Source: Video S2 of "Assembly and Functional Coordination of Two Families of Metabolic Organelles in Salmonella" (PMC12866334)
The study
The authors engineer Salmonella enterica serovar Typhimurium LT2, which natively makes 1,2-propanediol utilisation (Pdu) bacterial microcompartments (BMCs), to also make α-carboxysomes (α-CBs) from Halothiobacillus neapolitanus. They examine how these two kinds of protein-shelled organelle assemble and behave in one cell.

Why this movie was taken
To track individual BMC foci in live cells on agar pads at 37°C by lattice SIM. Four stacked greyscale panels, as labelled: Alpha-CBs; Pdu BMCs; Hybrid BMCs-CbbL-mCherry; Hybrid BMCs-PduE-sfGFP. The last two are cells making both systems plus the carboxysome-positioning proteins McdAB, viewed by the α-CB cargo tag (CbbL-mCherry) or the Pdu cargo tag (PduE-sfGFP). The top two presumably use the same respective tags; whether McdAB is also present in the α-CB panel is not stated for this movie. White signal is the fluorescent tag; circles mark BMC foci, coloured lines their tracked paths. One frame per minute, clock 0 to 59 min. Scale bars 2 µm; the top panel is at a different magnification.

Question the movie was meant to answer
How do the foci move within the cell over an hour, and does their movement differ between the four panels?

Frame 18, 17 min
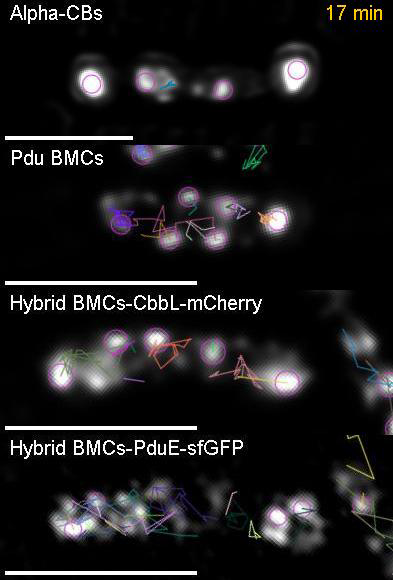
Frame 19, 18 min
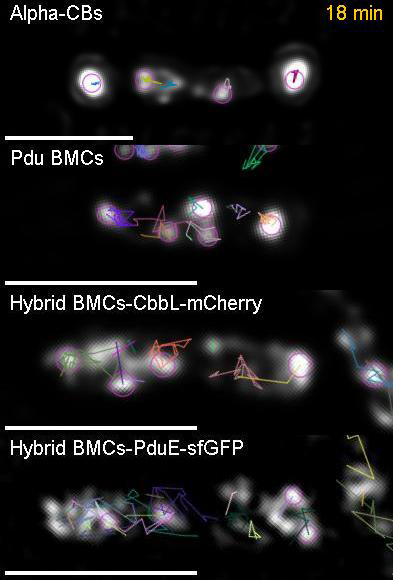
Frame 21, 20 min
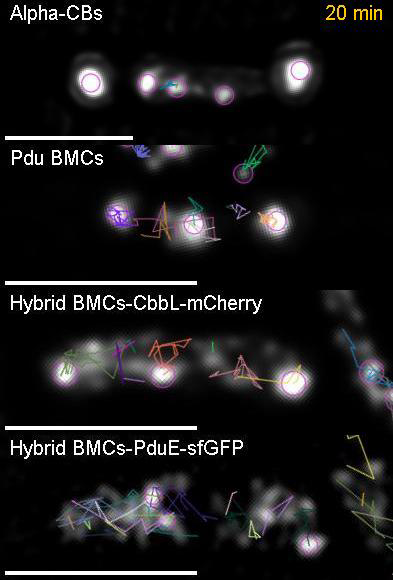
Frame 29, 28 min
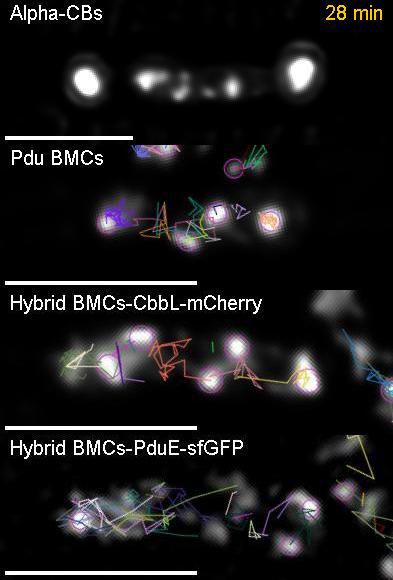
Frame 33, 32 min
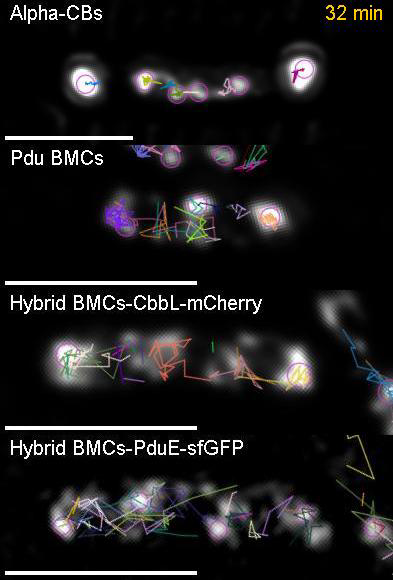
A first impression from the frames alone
Hybrid CbbL changes regime: one pole captures a bright mass at about 17 min and keeps it for the rest of the hour. Seen: for the first 16 min the far end holds only haze or transient weak foci, while the bright CbbL foci lie inward and reshuffle. At 17 min the midcell group breaks up and a bright far-end mass appears. It is present in essentially every later frame, opening into two foci and recombining without leaving, and midcell is mostly depleted from about 32 min. Established: nucleoid exclusion favours polar retention of large bodies, and McdAB normally opposes it. Inference: this cell may be losing McdAB-driven distribution, or its carboxysomes may be coarsening into a cluster too large to re-enter the nucleoid zone. The one-minute reshuffling then hides a slow, nearly one-way redistribution. It is surprising because the strain carries the positioning system.

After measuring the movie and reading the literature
A carboxysome mass enters one pole and stays
In the one hybrid Salmonella cell filmed, a bright mass of carboxysome enzyme replaced a spot just inside one cell end by a spot at that end within about a minute, and it was still there when the film stopped 43 frames later.

What cannot be tested comes first. There is one complete hybrid cell and one event. DNA and McdA were not imaged in it, and there is no z-stack. The cause is therefore open.

What is seen is clear. For 17 minutes one end of the cell holds little Rubisco cargo, while a bright focus sits just inside it. Between 16 and 17 min the bright mass is at the end instead, and it stays for all 43 remaining frames. The polar share rises from 0.076 to about 0.23 with no overlap between the two periods. Run at both ends of all four panels, the same test finds this end alone (p 0.007); allowing for eight ends, that is about 0.06. The adjoining zone loses 128 thousand units as the pole gains 106, and the spot is of similar size before and after. The balance is imperfect: the cell total also falls by 90.

The first reader was right about capture and retention. The donor, however, is subpolar. Midcell empties later, and the opposite end has no trend. "Slow one-way redistribution" is better described as a step preceded by a few minutes of faint entry.

The PduE panel shows the same cell. Pdu cargo fills that pole too, but earlier, from 11-13 min, without a significant step or matched local loss. Sharpness of the neighbouring cell changes at that time, so part of the early rise may be focus. At 17 min the donor zone does not lose sharpness, which speaks against focus for the CbbL step itself. Joint movement of the two organelles is possible but weakly supported.

Passive entry into a DNA-free pole and retention there is the simplest account (0.55). Failure of McdAB is untested. Coarsening finds little support, since the body is as large before entry as after, though it later grows by about 15% in area.

Carboxysome clusters excluded from the nucleoid and held at poles are known from McdB mutants, and polar confinement of aggregates from E. coli. In the source paper, static images of hybrid cells with McdAB already include some with bright polar CbbL, and Fig. 2e plots end clouds without time. Left as new is only the timing: one observed entry with retention, in 1 of 1 hybrid cell and 0 of 3 other cells, two of which began with filled poles. Many two-colour hybrid cells with a DNA label and z-stacks would decide it.

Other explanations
1. Focus or tilt bringing the far end into view. For: neighbour sharpness rises at 11-16 min, both channels gain at the pole from 11 min, total CbbL dips 90 k at the step. Against: at 17 min subpolar sharpness does not fall (0.092, 0.096, then 0.109) and polar sharpness is unchanged from 11-16 (0.108, 0.109); edges do not step. A z-stack is missing. 0.2 for the CbbL step, about 0.35 for the earlier PduE rise.
2. Nucleoid or division-cycle rearrangement opening polar space. For: both cargoes gain, midcell empties later. No DNA image. 0.15 as main cause.
3. Coarsening until too large to return. For: later polar spot area 743 against 646 px. Against: share rises only 0.22 to 0.24, and the body is already as large before entry. Below 0.1.
4. Loss of McdAB distribution in this cell: untested, at most 0.1; overlaps with the best explanation.
5. sfGFP-mCherry bleed-through behind the paired behaviour: residual pixel correlation 0.28 neither proves nor rules it out; earlier PduE timing argues against it. Does not touch the CbbL step.
6. Contrast scaling, bleaching, repeated frames: largely excluded.

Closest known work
Nearest: PMC12204374 (opened passages): H. neapolitanus carboxysomes form nucleoid-excluded polar clusters with restricted motion when McdB is lost. Same: carboxysome mass held at a pole. Left as new: the timed entry itself in a cell described as carrying McdAB and a second organelle, n = 1.
PMC3636022 (opened passages): E. coli aggregates diffuse within nucleoid-free poles; same physics, different cargo.
PMC5966378 (opened passages): DnaK-IpaC complexes confined to a pole by the nucleoid, growing there.
PMC12506020 (opened passages): nucleoid compaction and carboxysome position in S. elongatus.
PMC9132943 (opened passages): Pdu assembly at poles and polar clustering without PduK.
PMC4123723: not opened, abstract opening only.
PMC12866334: source, opened, static polar CbbL in some hybrid cells.

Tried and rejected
Duplicate frames (none); whole-cell brightening and cell translation (not seen); pole boundary (robust x 260-280); same step test at all panel ends (only this end passes). First sharpness index was spoiled by overlays; repeated on never-masked pixels, it argues against defocus of the donor zone at 17 min but shows a change in the neighbour at 11-16 min. A clean transfer in PduE was sought and not found. Dropped from the first version: that the pole and subpolar zones exchange exactly, that Pdu cargo jumps in the same minute, and that polar growth is absent (spot area rises about 15%). Neighbour intensity not usable, cut by the frame edge. First script failed on an import; supplement page view refused.

